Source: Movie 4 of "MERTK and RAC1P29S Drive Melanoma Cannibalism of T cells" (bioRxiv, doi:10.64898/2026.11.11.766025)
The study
The authors ask whether and how human melanoma cells take up T cells, and what the small GTPase RAC1, a regulator of actin, does in it. They compare the patient-derived melanoma line IGR1, which carries the RAC1 P29S mutation, with an isogenic line in which the mutation has been reverted to wild type (IGR1-RAC1 WT).

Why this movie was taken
It shows the reverted line, labelled IGR1-RAC1 WT in the frame; a companion movie shows the P29S line. Melanoma cells are labelled with CellTrace-CFSE (green) and plated on fibronectin. Jurkat T cells, a leukaemia line, were heat-killed (56°C, 30 min), labelled with CellTrace-Far Red (magenta) and added just before imaging, at about five per melanoma cell plated. Both dyes label whole cells; neither reports acidification or death. Single panel: fluorescence over brightfield, a single confocal slice, 20x objective. Images were acquired every 1.5 min; the printed clock runs from 0 to 748.5 min (about 12.5 h). The file may repeat or skip frames. Scale bar 20 µm.

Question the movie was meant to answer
How do the melanoma cells move and change shape, and what happens between them and the T cells over time?

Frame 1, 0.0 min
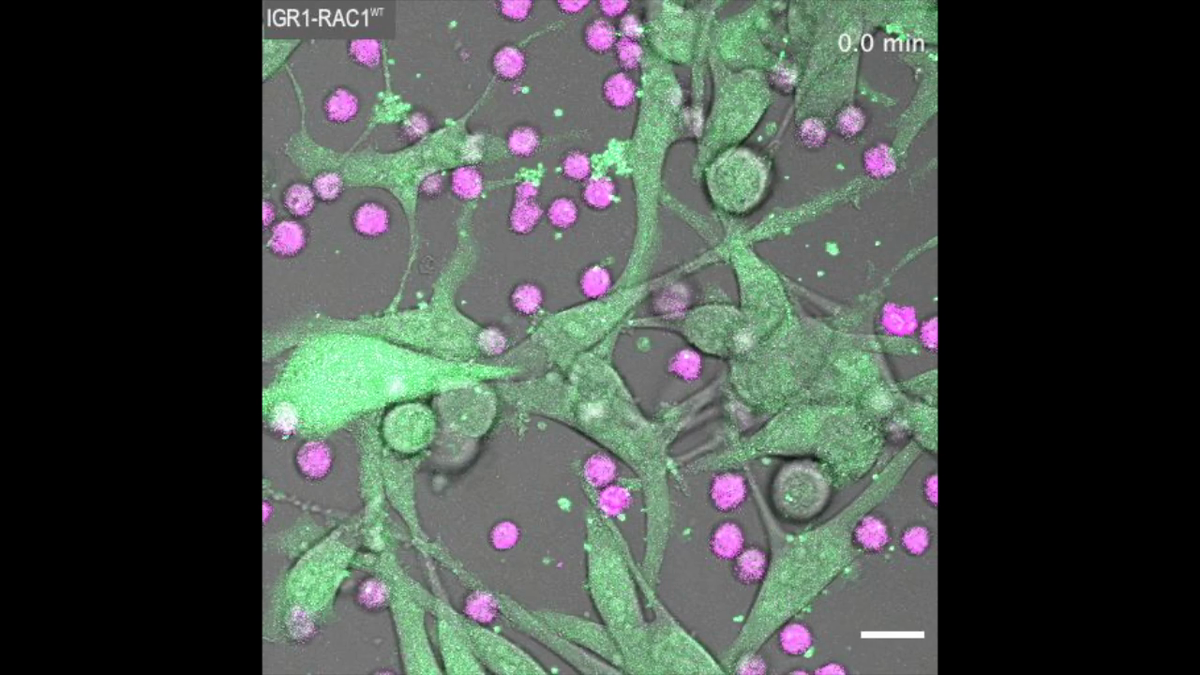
Melanoma cells crawl by pushing actin-rich protrusions forward, gripping fibronectin through integrins and retracting their rear. In other cells, RAC1 switched on by GTP drives the WAVE and Arp2/3 complexes to build branched actin, which spreads lamellipodia and can also shape the cup that engulfs a particle. P29S makes RAC1 cycle rapidly into its GTP-bound form; this reverted line shows what the cells do with normal RAC1 control. Because the Jurkat cells are heat-killed, they cannot crawl, attack or burrow in, so active capture or uptake would have to be the melanoma cells' work, although dead cells can still drift or stick.

At the start, most melanoma cells are well spread and elongated, with tapering processes that reach over or along neighbours, and broad ruffling fronts are not prominent. A few are rounded, perhaps in mitosis or loosely attached. The T cells, about 10 µm across, are mostly intact single spheres resting on open matrix, while some touch melanoma edges or processes. Several paler ones overlap melanoma bodies, but one optical slice cannot tell whether they lie above, below or inside. With T cells only just added, these are best read as contacts; no uptake is established yet.

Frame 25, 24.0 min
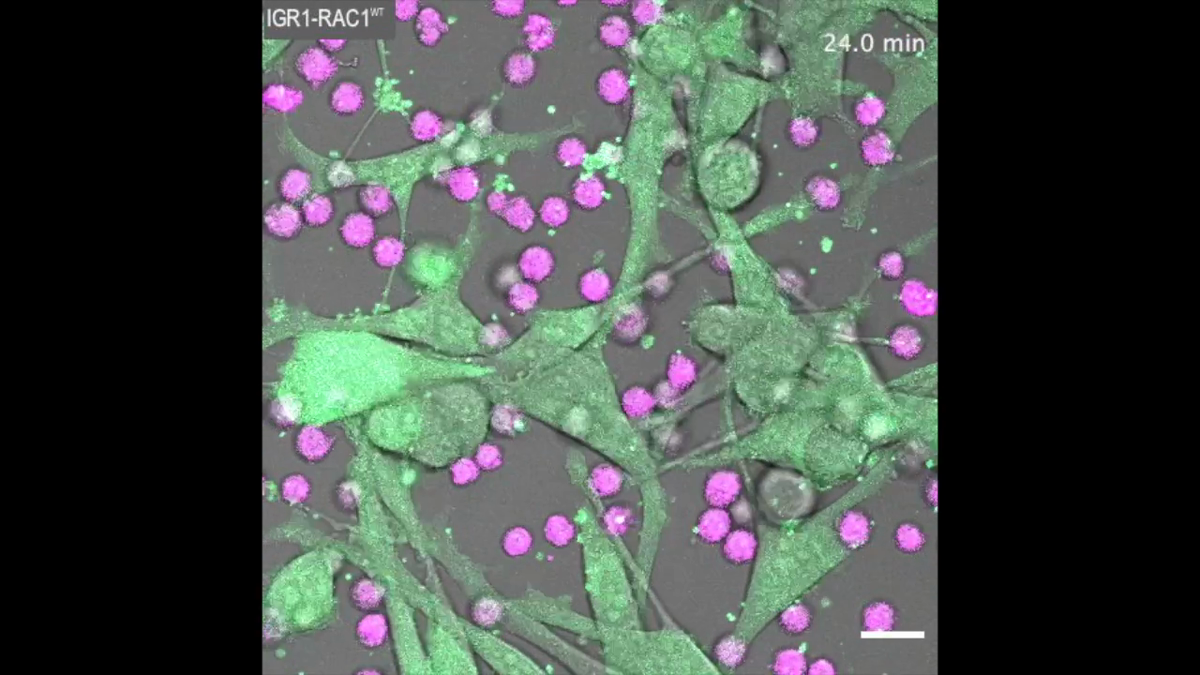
Over these 24 minutes the reverted cells mostly remodel in place rather than migrate. The brightest melanoma cell draws in its outer end and becomes more compact, and some long processes thin or shorten, as expected when myosin contraction outpaces adhesion and protrusion. Beneath it, the paler of two rounded neighbours flattens and broadens, probably attaching to fibronectin. A rounded, CFSE-labelled cell or fragment appears, out of focus, beside a neighbouring melanoma process between about 7 and 12 minutes. It probably settled there, although local rounding or blebbing is possible.

T cells keep arriving, probably by sedimentation and drift because heat-killed cells cannot migrate. The branched melanoma cell gathers several pale T cells along its body without extending an obvious engulfing cup. Surface receptors could hold them there, but the paleness may come from focus and overlap with CFSE, so it does not show internalisation. Contact is increasing; uptake remains unproven.

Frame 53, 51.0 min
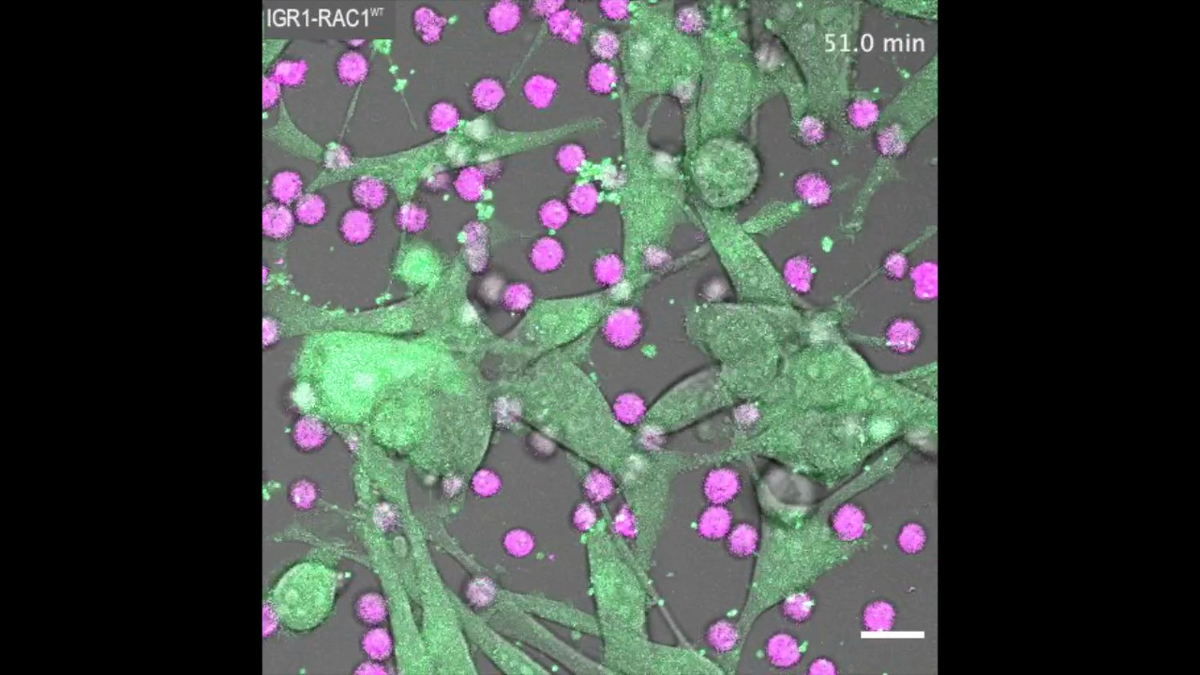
A melanoma cell is now moving T cells rather than just collecting what drifts onto it. The slender process rising from the cell beside the out-of-focus, rounded CFSE-labelled body reaches toward a T-cell pair with attached CFSE-labelled fragments. Between about 37 and 44 minutes the pair swings onto that process, and it ends about 15 µm from its starting place, while its nearest free neighbours shift much less. Dead cells cannot crawl, so adhesion to the process followed by actomyosin pulling is the likeliest cause, though passive drift could have helped. The pair pales as it moves onto the process yet keeps its outline and shows no enclosing cup. This supports the earlier caution that paleness alone does not mean internalisation.

Protrusion is now more evident: the branched cell lengthens one arm, and the central cluster pushes a broad lobe into the gap. The brightest cell withdraws its tapered process and overlaps its rounded neighbours, so RAC1-WT cells still extend and retract.

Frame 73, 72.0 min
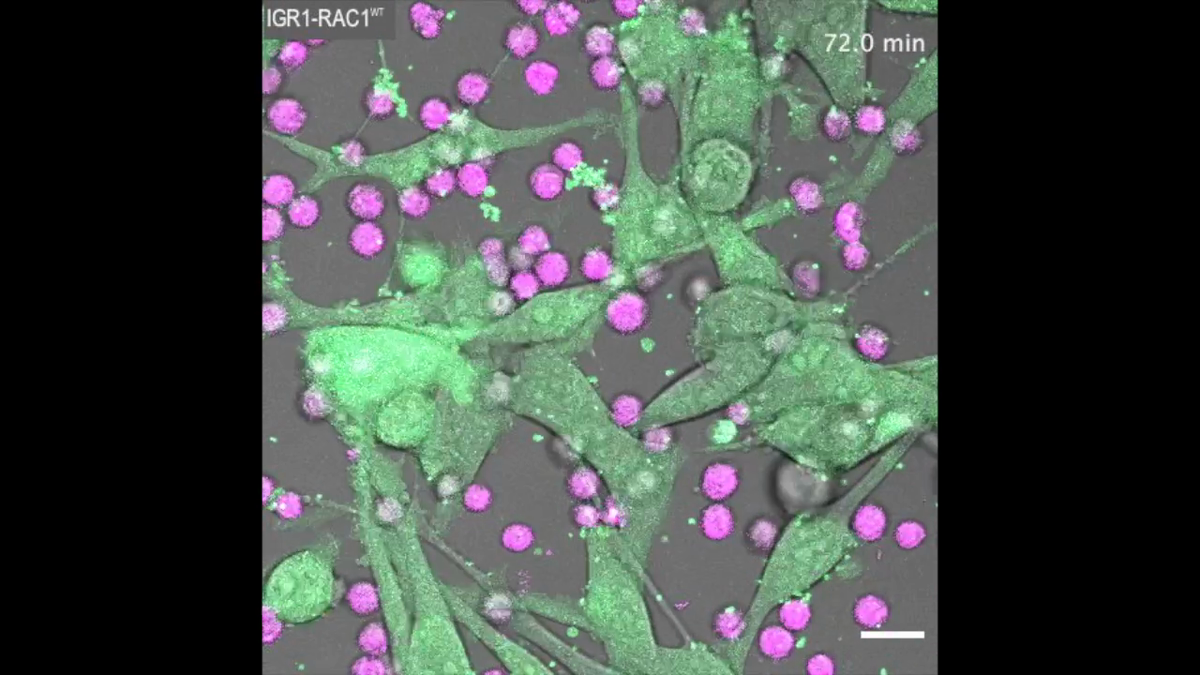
The melanoma cell that handled the T-cell pair is now spreading its slender process into a broad, thin sheet with fine spikes at its edge, consistent with branched actin filling in between filopodia. The sheet closes much of the gap to its neighbour, and RAC1-WT cells can evidently still make a lamella locally. Several T cells gather against it: two shift about 5–8 µm toward it, mostly by 60 min, and the pair moves back with it. Adhesion and pulling could explain the pair, but drift may bring the free ones.

Contact still does not establish uptake. A pale T cell beneath the branched cell regains Far Red signal at the cell's edge, so its earlier paleness reflected focus or overlap. A pale sphere overlapping the sheet's base remains ambiguous.

Elsewhere, retraction continues: the triangular cell becomes a compact spindle, pulling away from a large rounded body that lies mostly out of focus and so shows little CFSE, and the cell above the central gap narrows to a stalk as its body gathers below.

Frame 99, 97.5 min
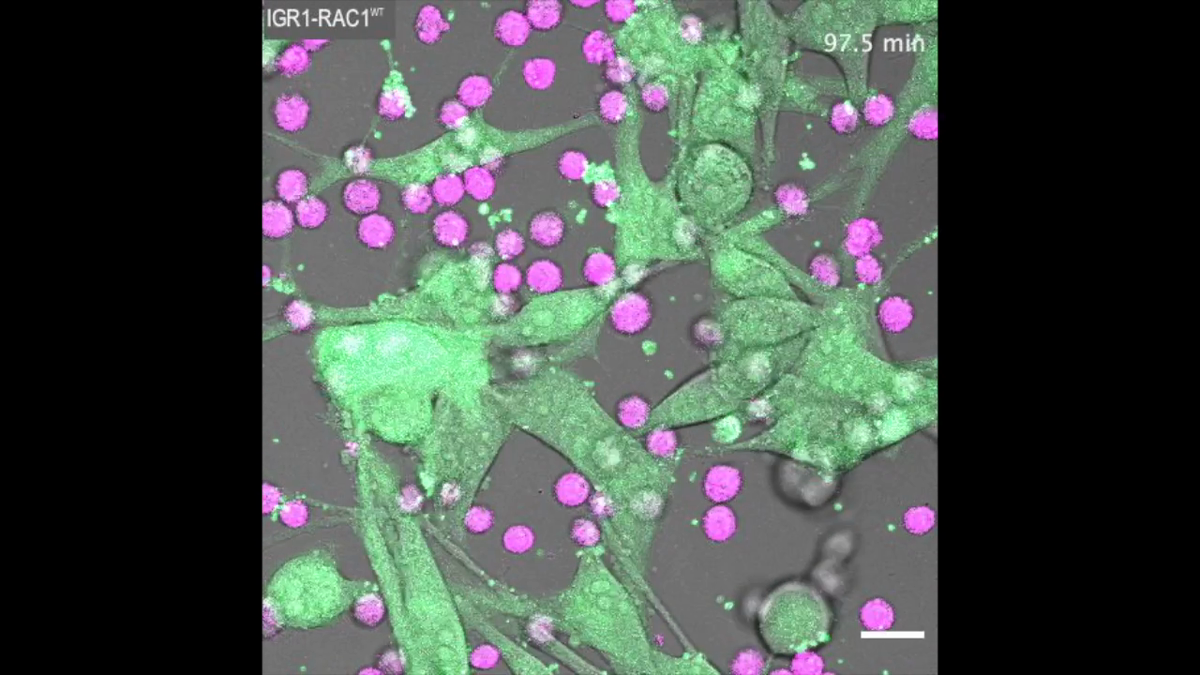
The spindle-shaped melanoma cell now gives up its grip on the fibronectin and rounds up. It shortens to a compact oval by 87 min and then moves quickly: at 93 min its body hangs on a thin process, and by 97.5 min it is a refractile sphere about 20 µm farther from the cluster, with out-of-focus beads where the process had been. Actomyosin tension pulling the process loose, so that the body recoiled toward its remaining attachment, fits this displacement. Entry into mitosis could also cause the rounding, but no chromosomes or division are visible. Nearby T cells are displaced too, probably dragged or pushed.

The melanoma sheet that had spread toward the T cells becomes thicker and more compact, so its protrusion was not sustained. The rounded CFSE-labelled body beside it is lost from focus at about 79 min; merging with the sheet is not established.

T cells still line the branched melanoma cell as intact spheres, with no enclosing cup visible. Uptake remains unproven.

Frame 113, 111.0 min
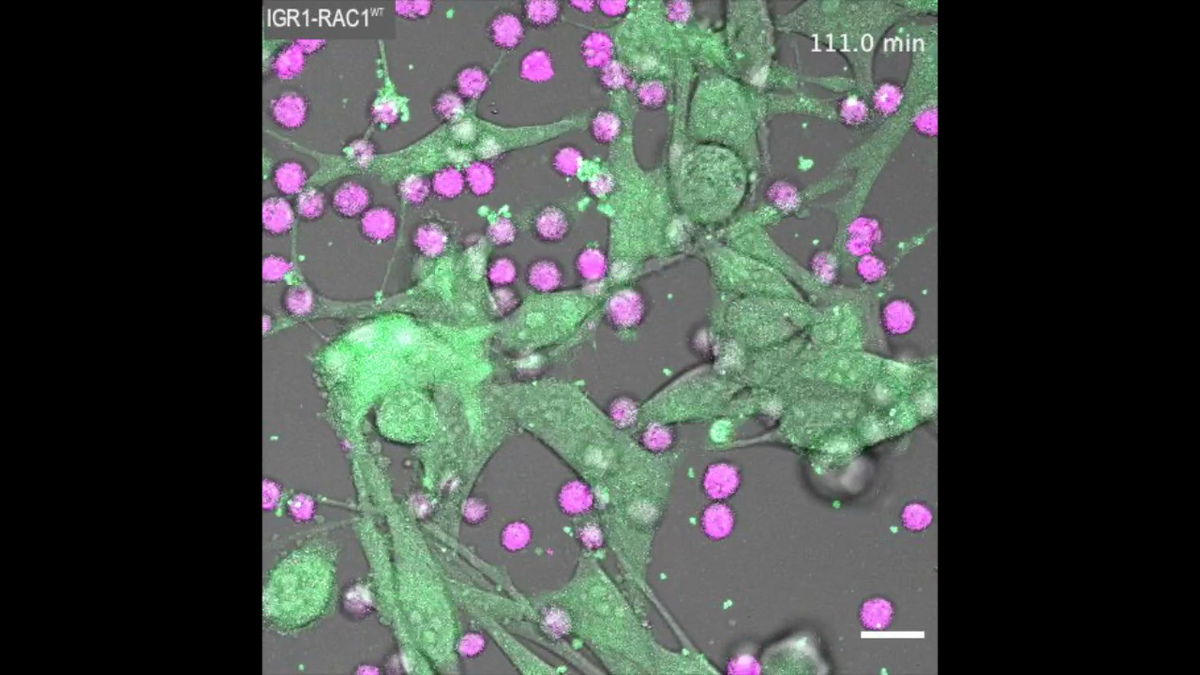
The melanoma cell whose sheet had thickened is protruding again, this time around a contact with a T cell. That T cell shifts about 8 µm toward it, mostly by 103.5 min, while close neighbours move less. A thin, ruffled edge then appears beside and above it at about 108–111 min. Renewed actin assembly, perhaps triggered by contact, could produce this ruffle. Because the T cell moves first, drift or pulling by an unresolved process could have delivered it. It stays round and Far Red-bright at the sheet's margin: a candidate for early capture, not an engulfed cell.

The rounded melanoma cell near the lower margin moves another 10–15 µm away between 99 and 103.5 min. This continued movement fits weak anchorage and drift as well as the earlier recoil explanation.

The brightest cell draws back its lower edge, and its paler neighbour now stands out as a compact sphere. Its earlier flattening therefore did not lead to lasting spread attachment.

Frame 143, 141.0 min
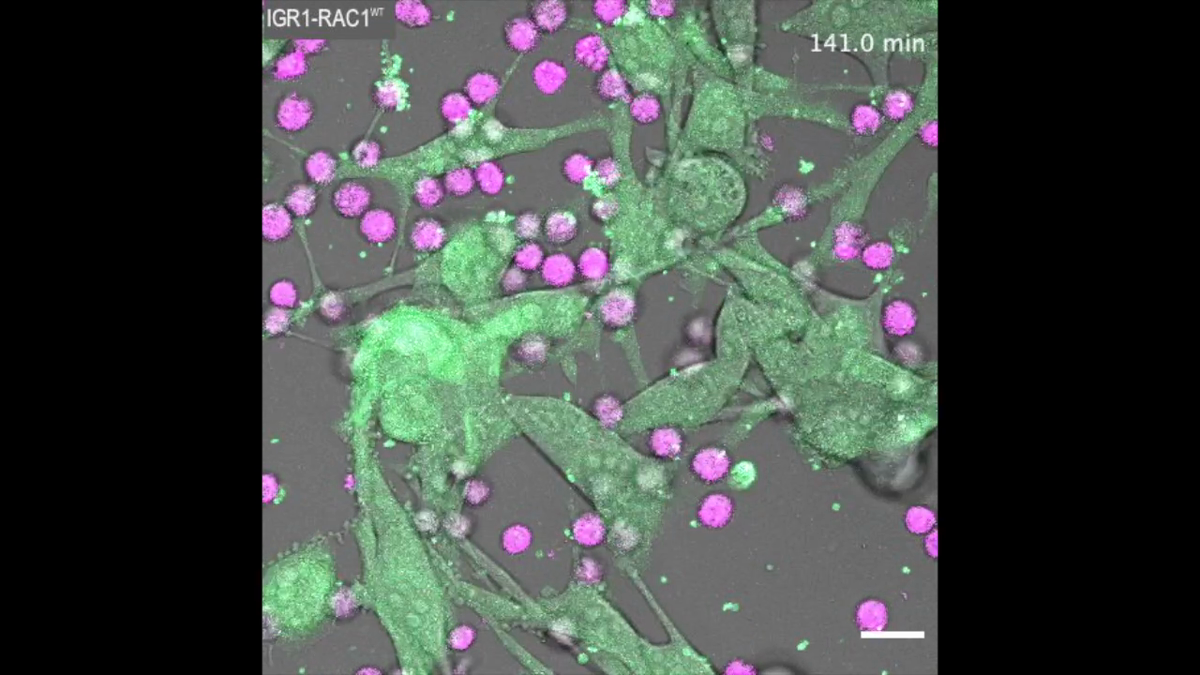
The candidate capture has not progressed. The melanoma cell's ruffle above the touching T cell thins from about 115 min and leaves only a faint fringe after about 125 min, while the cell gathers into a thick, smooth-edged oval. The T cell remains round and Far Red-bright outside that edge. With normal RAC1 control, actin assembly here lasted roughly a quarter of an hour and did not close a cup around it.

Melanoma cells still haul T cells as they retract. On the left, a T cell shifts about 15 µm toward the lower cells along a thin process between 111 and 132 min, before I lose track of which one it is. Another moves about 10 µm as its process shortens. Adhesion coupled to actomyosin contraction fits both, although free T cells nearby also drift.

The brightest cell draws in its outer margin while extending an arm along its neighbour, suggesting polarised contraction and protrusion. Slender, pointed processes grow from that neighbour's underside into the gap, without spreading into a broad lamella. Uptake remains unproven.

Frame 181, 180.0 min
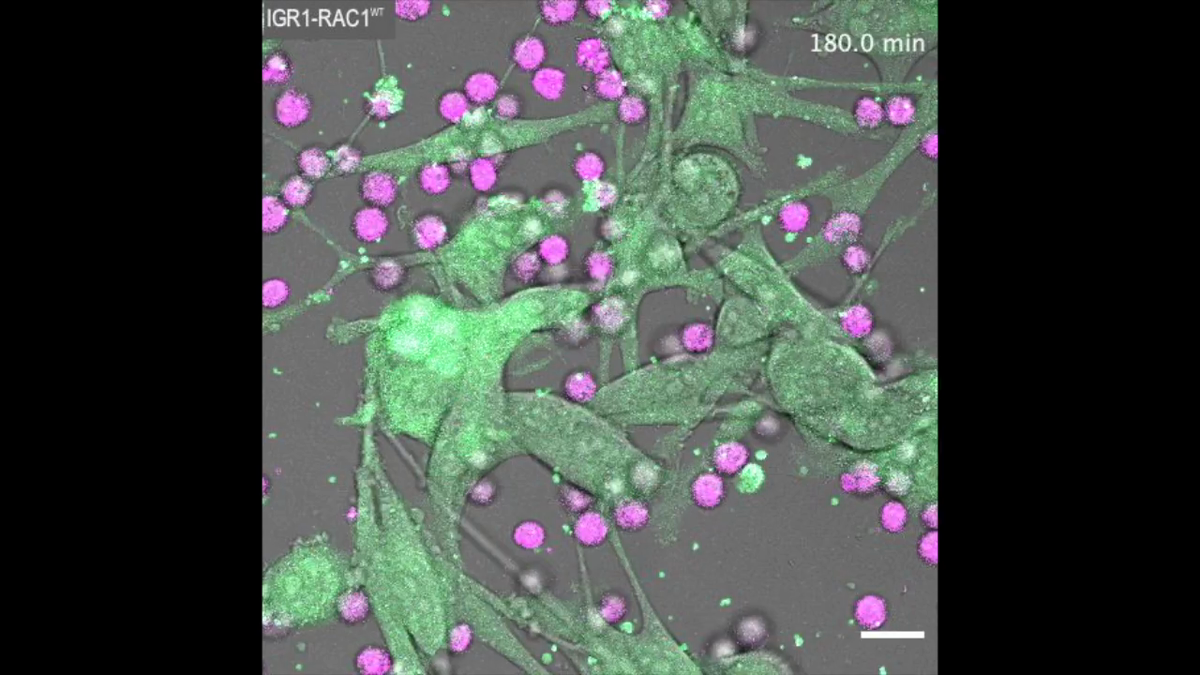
Contraction now dominates in several melanoma cells and shows that some overlapped T cells were never taken up. As the cell below the central gap shortens, its trailing edge withdraws from a pale T cell, which regains Far Red signal outside it by about 159 min. On the right, a spread cell loses the thin sheet bridging to its neighbour and becomes a thick, smooth-edged body, as expected if actomyosin tension outpaces adhesion. The sphere beside it becomes continuous with CFSE-labelled cytoplasm by 156–162 min, so it was probably an out-of-focus part of a labelled cell.

Protrusion persists locally: the cell whose ruffle stalled extends toward the row of T cells and overlaps some of them, without a visible closing cup.

The brightest cell compacts, exposing several CFSE-bright, T-cell-sized round bodies by 180 min. An engulfed T cell in the imaged plane should push CFSE-labelled cytoplasm aside and stay Far Red-bright; these bodies do neither, so T cells lying over or under the cell, or its own blebs, fit better than uptake.

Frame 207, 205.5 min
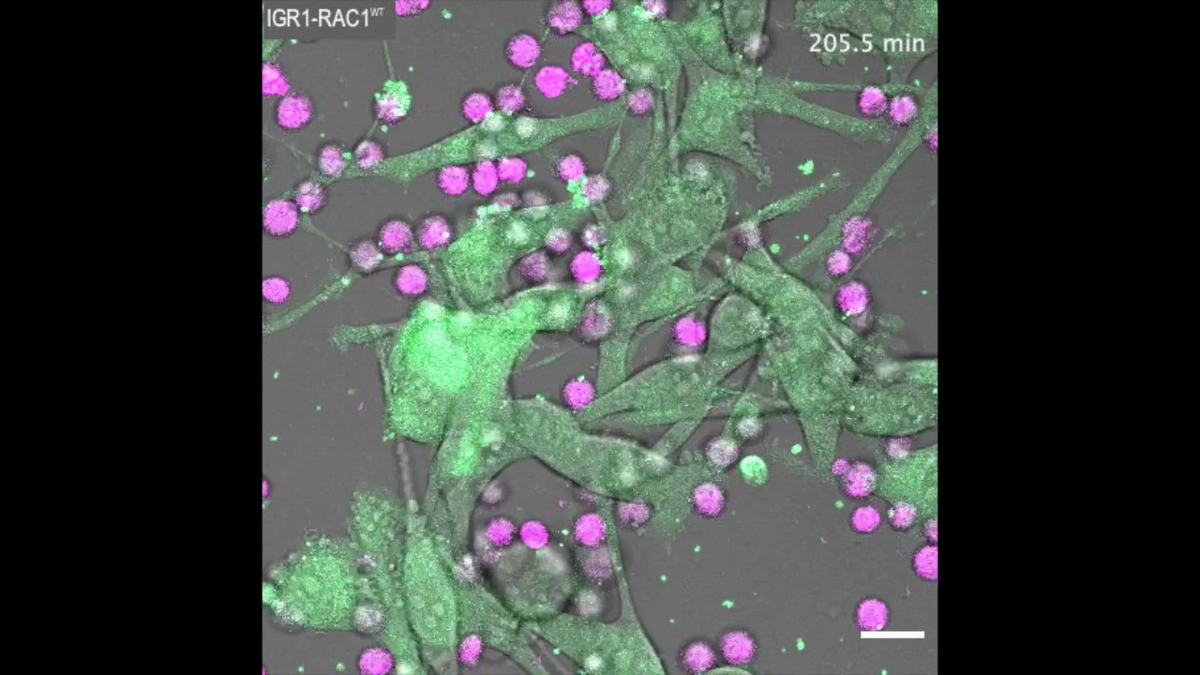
The melanoma cells now pair sudden retraction with local re-spreading. Between 195 and 201 min, the lower-left cell's long process loses its hold beside the brightest cell and its ragged end drops back about 20 µm, fast enough to suggest adhesions failing under actomyosin tension. Nearby, a large rounded cell with weak CFSE signal comes into view and moves about 15 µm among T cells in the same minutes. It may be the rounded cell seen near that margin earlier, now pulled or drifting back.

Elsewhere, adhesion recovers: the sphere within the central cluster flattens and loses its sharp rim, while the thick right-hand body elongates and extends a pointed lower end.

A pale T cell regains Far Red signal as it emerges beneath the branched cell, so it had not been engulfed. The brightest cell's arm newly overlaps another, a candidate for capture. Its CFSE-bright bodies blur together, leaving their identity unresolved; uptake remains unproven.

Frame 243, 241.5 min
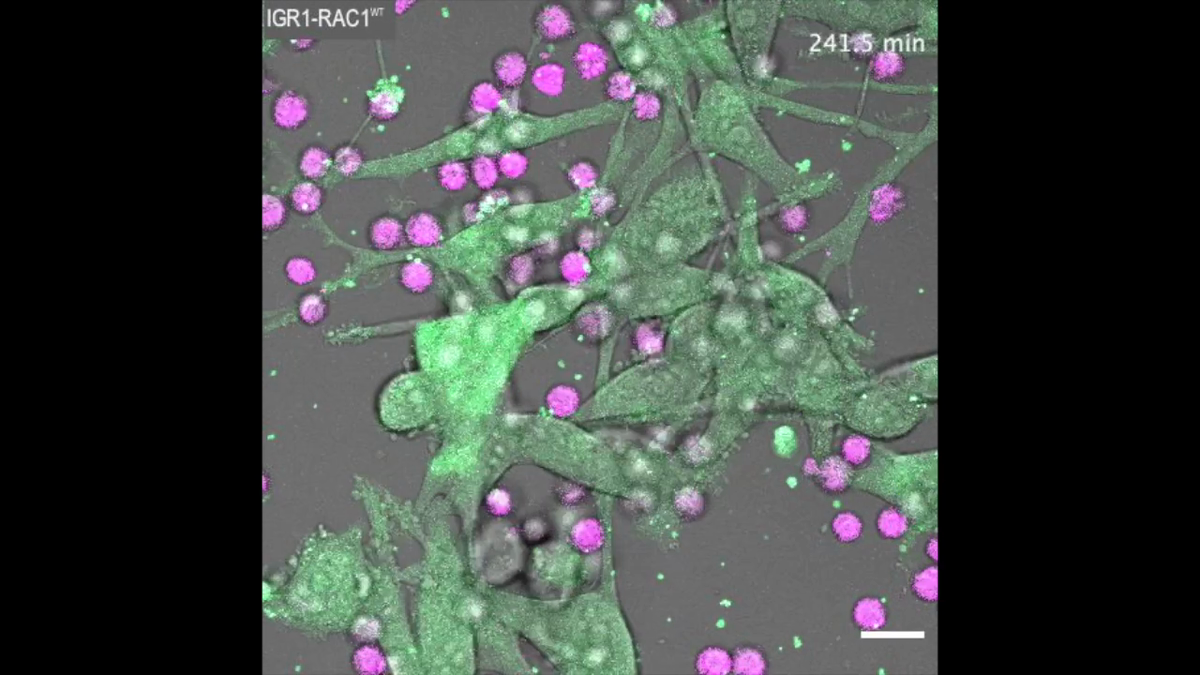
A large rounded melanoma cell among the T cells in the lower gap is probably completing cytokinesis. It is still one elongated body at 229.5 min, but by 235.5 min a deep cleft separates two roughly similar bodies. A contractile actomyosin ring would produce this furrow. If this is the cell that detached earlier, mitosis explains its rounding better than lost grip alone; blebbing or overlapping cells remain possible, because no chromosomes are labelled.

The brightest cell contracts into an angular shape, while its paler neighbour becomes a compact sphere by 235.5 min, after a slender process alongside has disappeared.

The branched cell beside them seems to transport T cells: two travel about 15 µm along the underside of its process, while those above barely advance. One, earlier overlapping the process, regains Far Red signal outside it; the other pales in the crevice beside the brightest cell. On the right, another pales under an advancing melanoma edge. Both are uptake candidates, with no closing cup resolved.

